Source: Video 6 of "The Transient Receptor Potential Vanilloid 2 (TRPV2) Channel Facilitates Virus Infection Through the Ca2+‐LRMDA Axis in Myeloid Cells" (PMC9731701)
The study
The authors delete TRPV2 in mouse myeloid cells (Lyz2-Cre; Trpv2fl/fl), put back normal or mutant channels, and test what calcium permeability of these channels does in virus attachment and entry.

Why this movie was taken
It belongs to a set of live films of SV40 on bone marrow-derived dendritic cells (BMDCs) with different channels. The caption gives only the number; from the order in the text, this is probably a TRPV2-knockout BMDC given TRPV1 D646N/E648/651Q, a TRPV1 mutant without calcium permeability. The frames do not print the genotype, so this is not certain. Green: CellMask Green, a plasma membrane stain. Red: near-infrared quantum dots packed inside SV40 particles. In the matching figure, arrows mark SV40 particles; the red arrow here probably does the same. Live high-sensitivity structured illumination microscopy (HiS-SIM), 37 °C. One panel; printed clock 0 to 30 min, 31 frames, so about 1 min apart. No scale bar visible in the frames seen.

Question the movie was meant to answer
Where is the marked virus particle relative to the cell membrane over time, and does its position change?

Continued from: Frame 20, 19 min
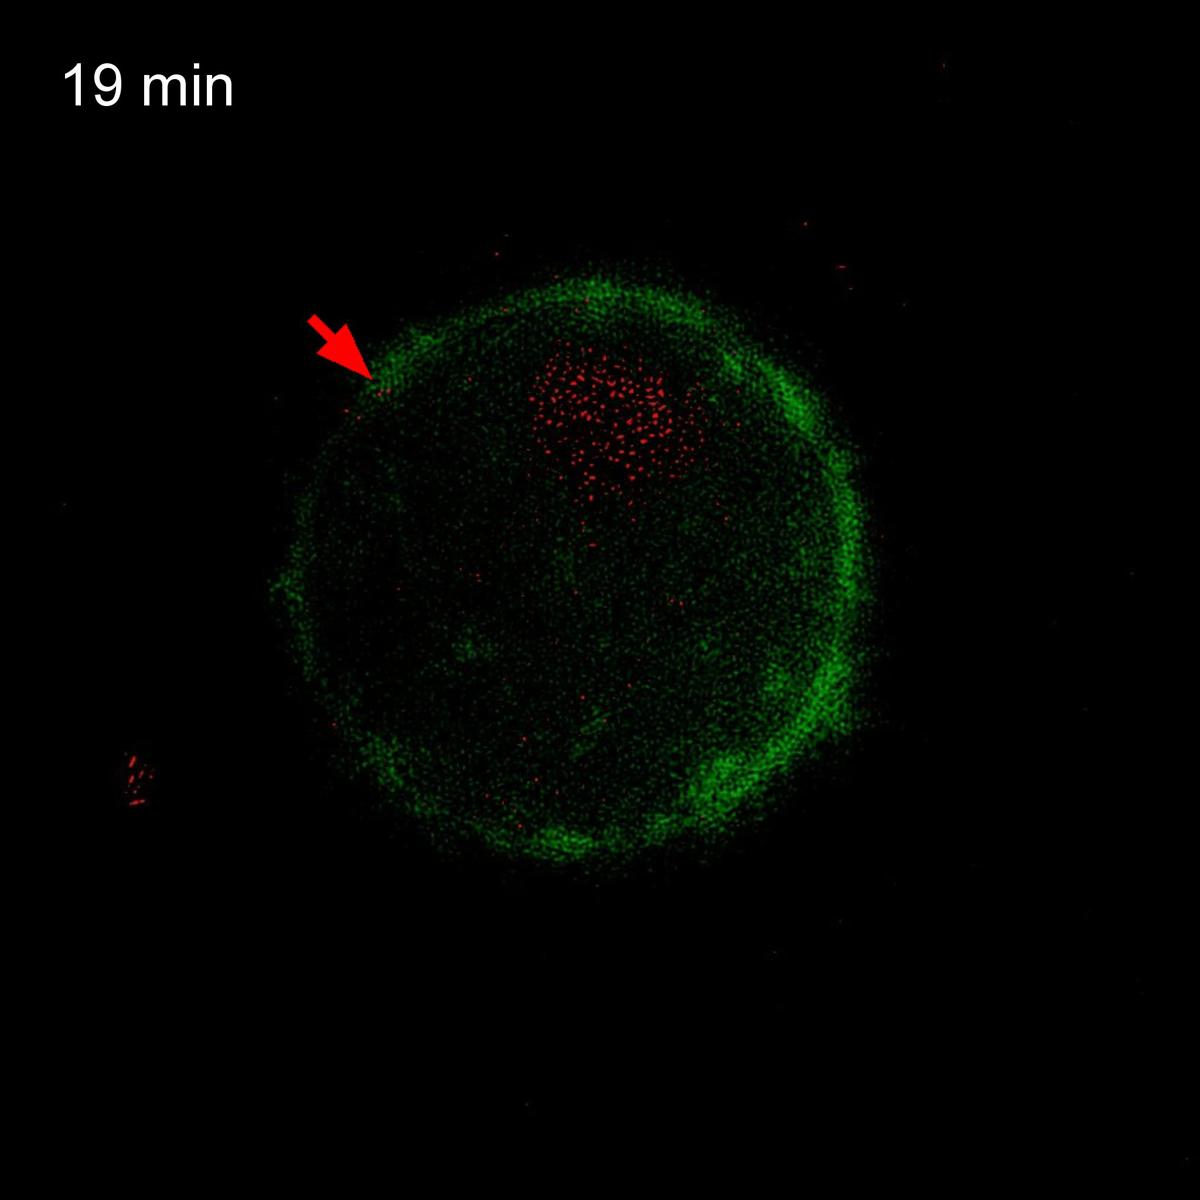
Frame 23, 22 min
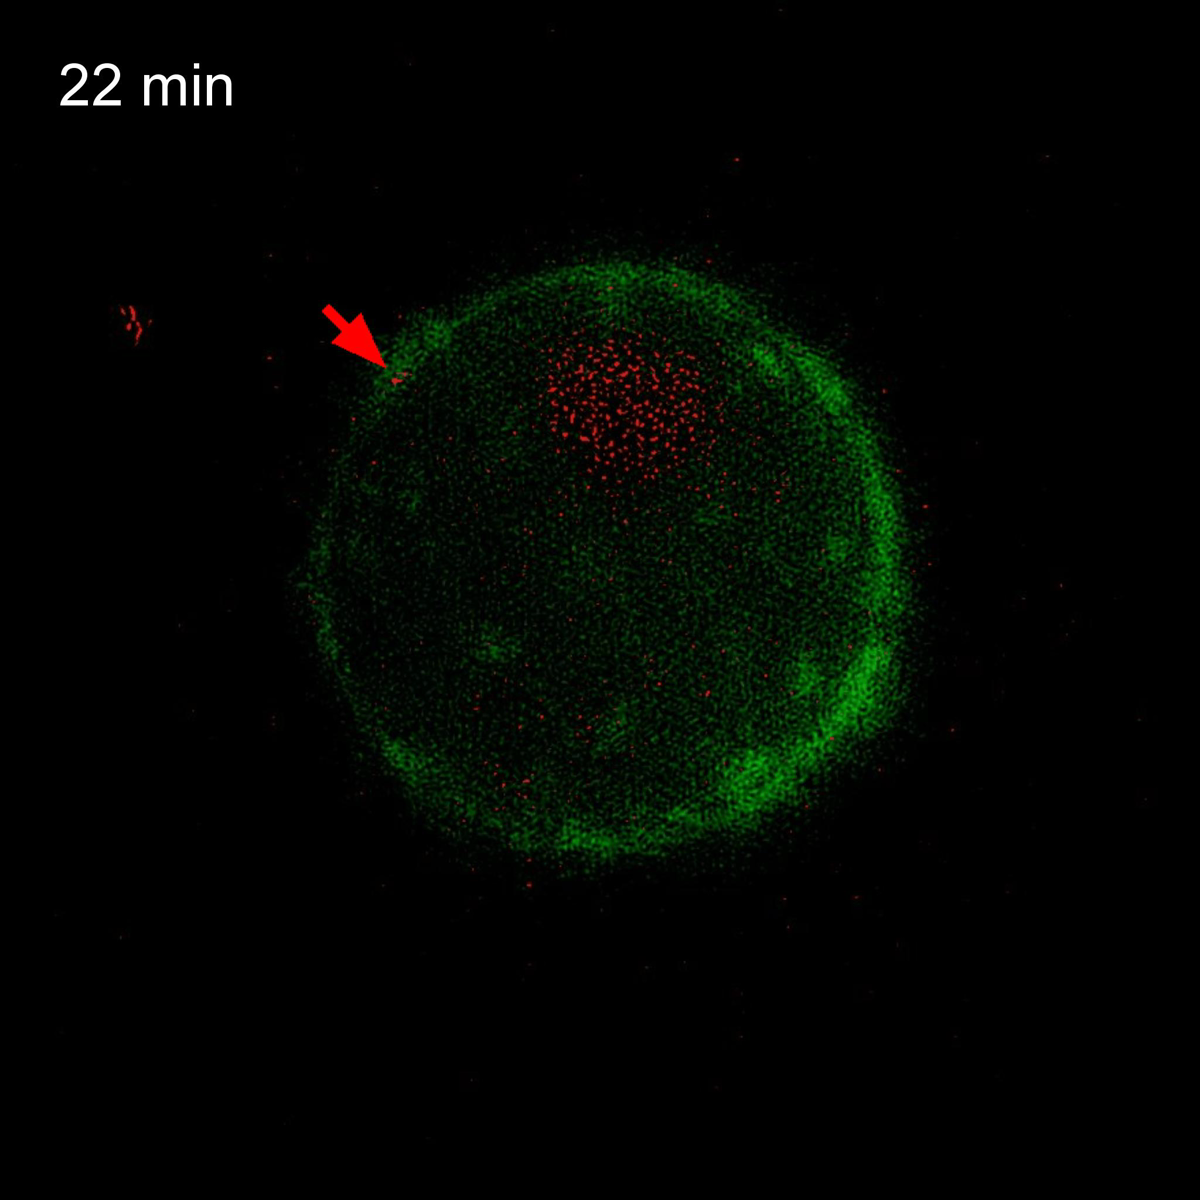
The marked SV40 remains held at the dendritic cell's edge, now 22 min into the film, even though the cell keeps moving. The cell shifts further away from the marked side, and its far flank advances about twice as far as the near one, so the outline widens slightly; this could be mild spreading or a small focus change. The virus signal travels with its stretch of rim, ending just inside it beside the same CellMask patch. It nearly vanishes at 21 min and returns brightly at 22 min, so the gap is flicker or focus, not release or entry. Continued attachment to membrane or cortex fits best, with a vesicle waiting just beneath still possible.

At 21 min faint quantum-dot specks appear throughout the cell, but specks also show outside it and their positions do not persist, so they are probably noise or display scaling, not virus spreading inward. The dense group shifts the same way as the cell, but less than the internal CellMask patches, so its depth and coupling remain unclear.

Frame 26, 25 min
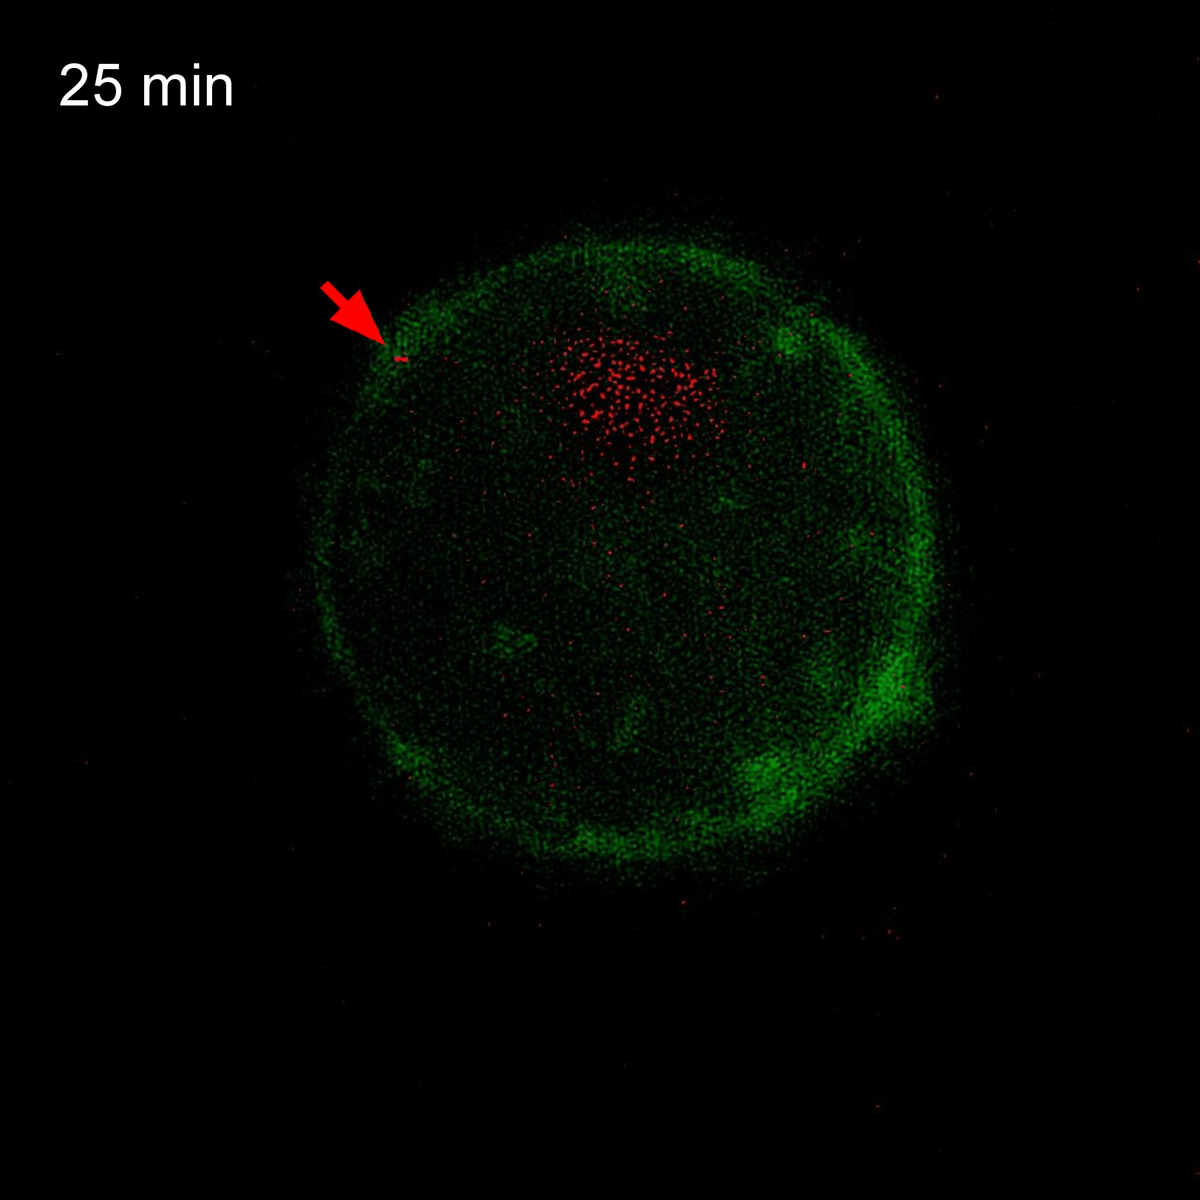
The marked SV40 is still held at the dendritic cell's edge at 25 min, and the cell's outline is now enlarging around it. The side facing away from the virus advances most and the upper rim also moves outward, while the flank below the virus hardly moves, so the cross-section gains about a tenth in area in three minutes. This strengthens my earlier suggestion of spreading, though swelling or a focal plane nearer the cell's widest level would look similar. The puncta stay beside the CellMask patch and move outward with it, so the virus ends slightly farther from the cell centre. Its signal only changes shape between a small group of dots and a short bar. This favours a bond to membrane or cortex; a vesicle just beneath the membrane is still not excluded.

The dense group shifts about as far as the internal membrane patches, but more toward the upper rim and less sideways, so it is probably associated with the cell without being fixed to the same structures. A large cluster in the medium at 23 min has nearly gone by 24 min, without visible capture.

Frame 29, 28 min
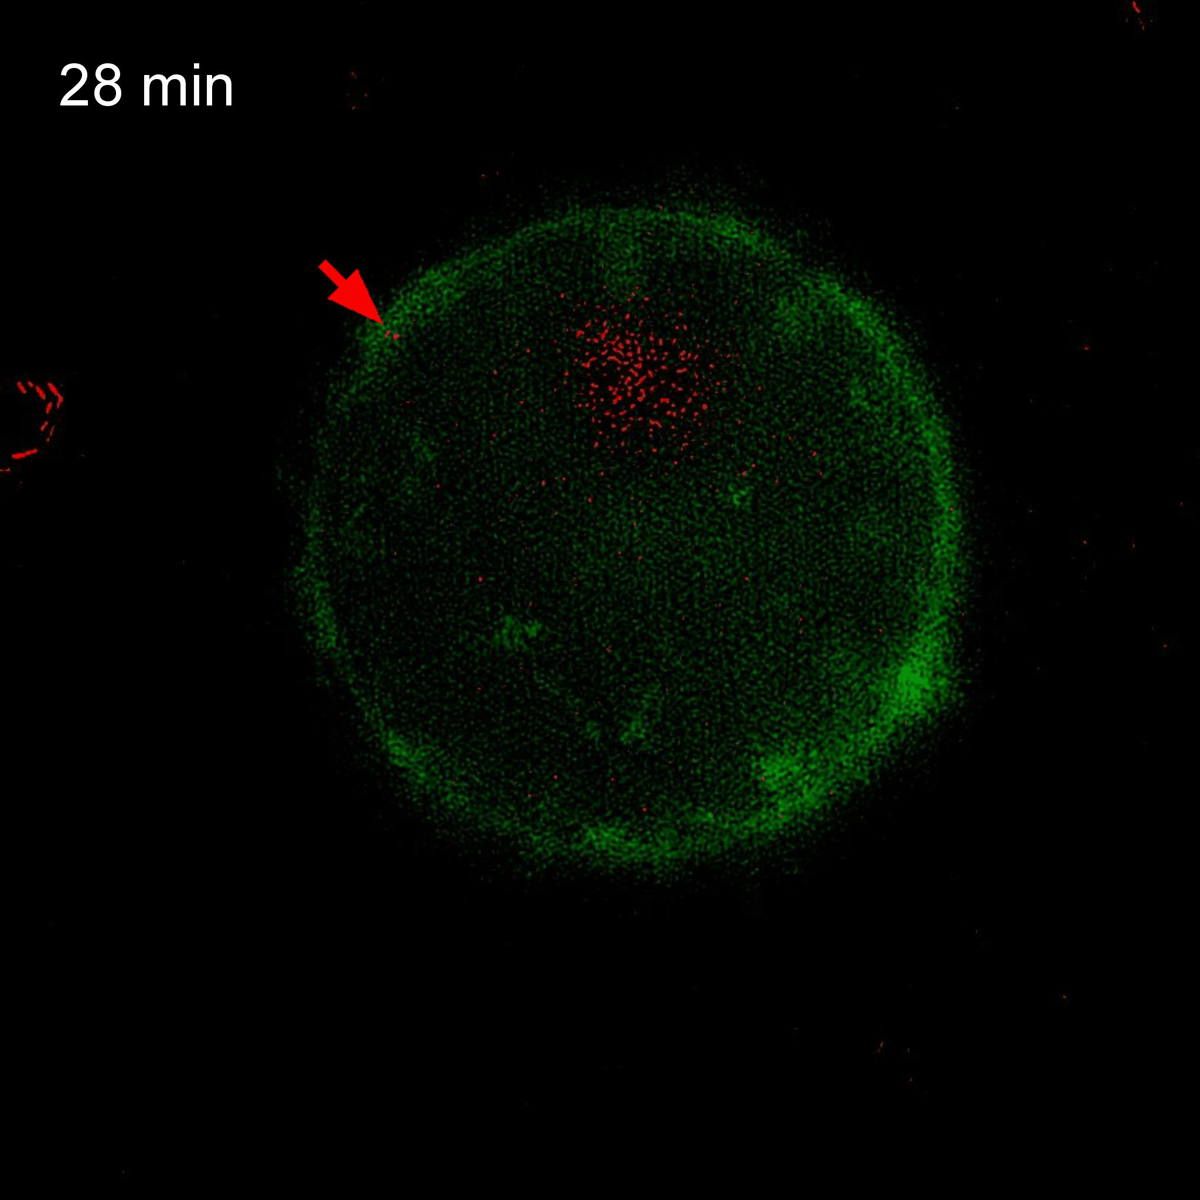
The dendritic cell keeps enlarging and carries the marked SV40 outward with its surface, so the virus has still not entered visibly at 28 min. The cross-section gains about another tenth in area in three minutes: the upper rim and the flank away from the virus advance steadily, the near flank about half as far, while the bottom stays almost fixed. The virus signal, changing only between one dot and a pair, keeps its place just inside the rim beside the CellMask patch.

The membrane patches spread apart roughly in proportion to the outline: those near the upper rim rise clearly, the lower ones move little. A focus change alone would be less likely to do this, so spreading or swelling is probably real; light stress or osmotic change could contribute. The dense group rises only about half as far as the upper rim, less than simple stretching predicts at its position, so it is not firmly tied to the expanding surface. A thin, beaded CellMask thread becomes visible between two interior patches, perhaps a membrane tubule or the edge of a fold.

Such expansion could raise membrane tension, which in other cells opposes endocytosis, but nothing here measures it. Arrested entry fits, with a vesicle just beneath the membrane still possible.

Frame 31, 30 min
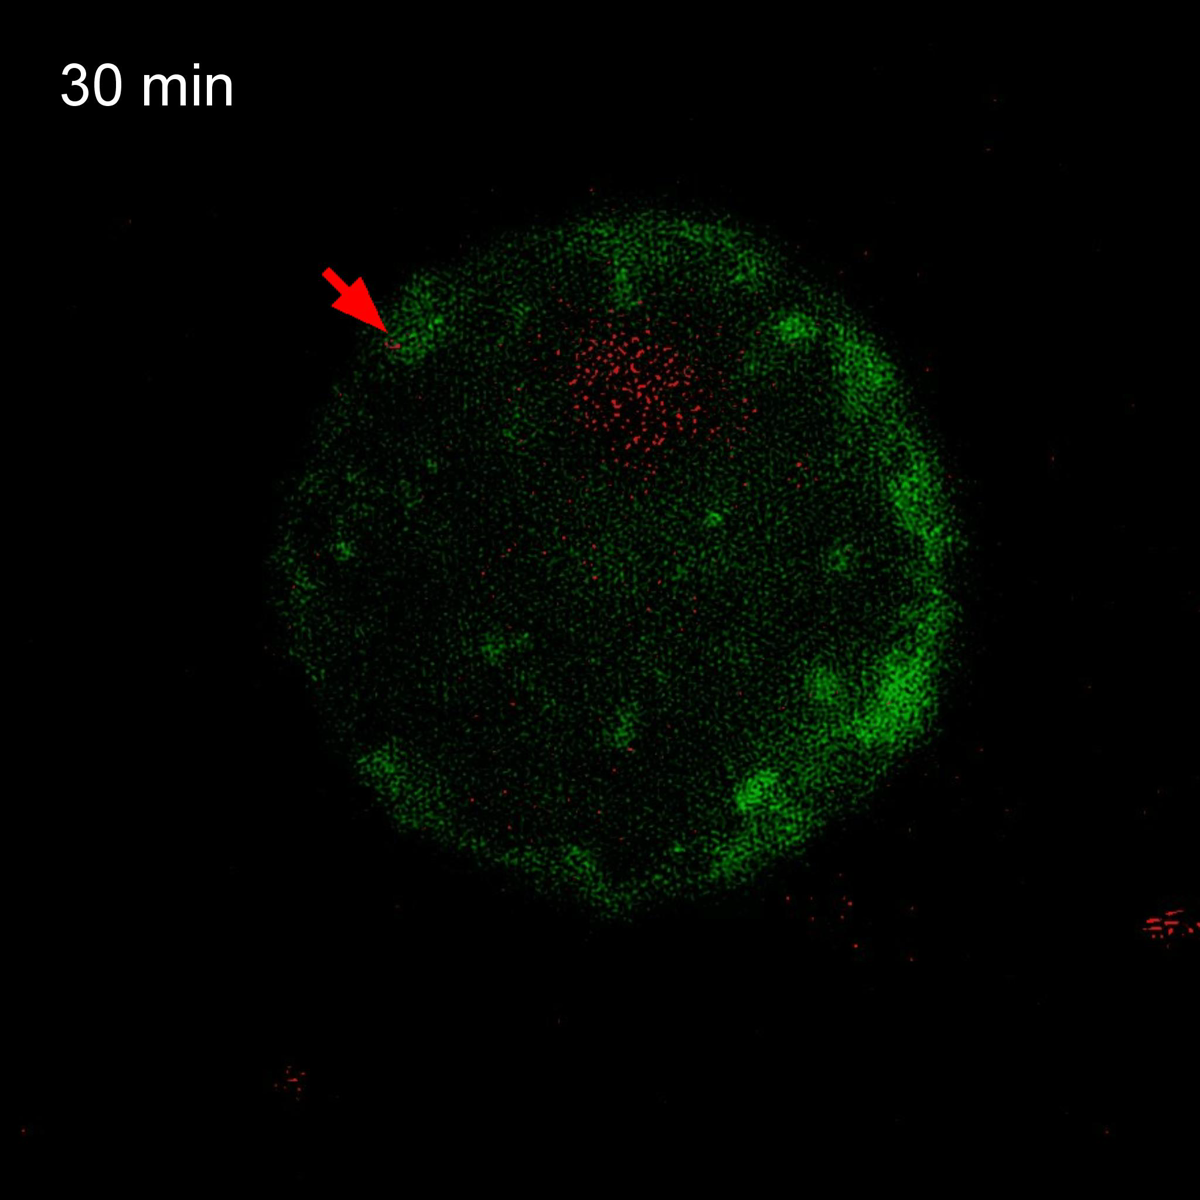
The marked SV40 ends the film still held at the dendritic cell's edge, with no sustained inward movement in 30 min. The cell surface does change: within one minute, at 29 min, the CellMask rim turns broken and patchy, and about twice as many compact patches stand out inside it. These are probably membrane folds, though internalized membrane is possible. The flank below the virus and the bottom edge move outward, then the whole cell, virus and dense group shift together in the last minute. The virus keeps its place at the end of the same patch and is no nearer the cell centre.

Such an abrupt loss of a sharp rim suggests a step in focus, so I gave focus too little weight at 28 min. Yet the outline stays near its widest, so the plane has not simply moved toward a pole of a round cell; a plane near a flattened, attached face, or real wrinkling of the surface, would fit. Folds would also weaken the tension idea.

Attachment without visible entry fits a requirement for calcium conduction, but one particle, an inferred genotype and no control here cannot prove it. A vesicle just under the membrane remains possible.

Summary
The dendritic cell holds SV40 at its surface for 30 min without visibly carrying it inward. In other cells, viral VP1 binds the ganglioside GM1, and membrane curvature then starts uptake (PMC3828148). This cell probably lacks TRPV2 and carries a TRPV1 mutant that does not pass calcium, so binding may be possible while a calcium-dependent entry step is missing.

At 0 min the marked virus lies at the inner edge of the CellMask rim. In the first minutes virus and rim patch already move together, and by 7 min the cell has drifted sideways with its virus. Until 19 min the near flank deforms and the cell drifts back, yet the particle stays beside the same membrane patch. Virus clusters in the medium come and go without visible capture. The outline enlarges slowly from about 5 min and much faster from about 20 min, by roughly a fifth in diameter by 28 min, and the virus moves outward with it. At 29 min the rim abruptly turns patchy and internal CellMask patches become more numerous. A dense virus group within the outline persists throughout, at unknown depth.

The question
The marked particle stays at or just inside the CellMask rim, and its position relative to the membrane does not visibly change. Its distance from the cell's outer edge stays at about 7–11% of the cell radius wherever the signal is clear up to 28 min, with no inward trend; at 29–30 min the broken rim makes this distance uncertain. It moves across the field, but with its stretch of cell edge, and ends farther from the cell centre because the outline enlarged.

The movie answers the position question fairly clearly, but the entry question only partly. The same measurement does detect inward movement in two 15 min films of this set (Videos 3 and 5), where the marked particle sinks by about 4–5% of the cell radius within 13–15 min; in the 30 min Video 4 it stays at the rim, as here. Those films do not print their genotypes either. This movie cannot separate bound virus from a vesicle just beneath the membrane, and the signal nearly vanished at 14 and 21 min. One particle and an inferred genotype cannot show that calcium permeability is required.

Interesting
First, the cell outline enlarges while the virus, rim and membrane patches move apart roughly in proportion; the dense group lags. This could be spreading, osmotic swelling or light stress. Video 4 also enlarges late, by about 7% in diameter after 22 min, so long imaging may contribute. I am moderately sure the outline grows but unsure that volume does, since focus may drift. Volume imaging with a cytosolic dye, at varied light dose and with virus-free cells, would test this.

Second, CellMask patches appear inside the outline and are clearest at 30 min, and by 28 min the interior stain has about doubled while the rim has dimmed by about a third. If this is endosomal membrane, general endocytosis continues while this virus stays put; it could instead be surface folds and out-of-focus membrane. My confidence is low. Z-stacks, dextran uptake and quenching of surface dye would separate these.

Third, the virus stays at the end of one thick CellMask patch for 30 min, perhaps a ruffle or GM1-rich site anchored to the cortex. The association is clear, but its cause is a guess. Labelling GM1 and actin, then disrupting each, would test it across many particles.

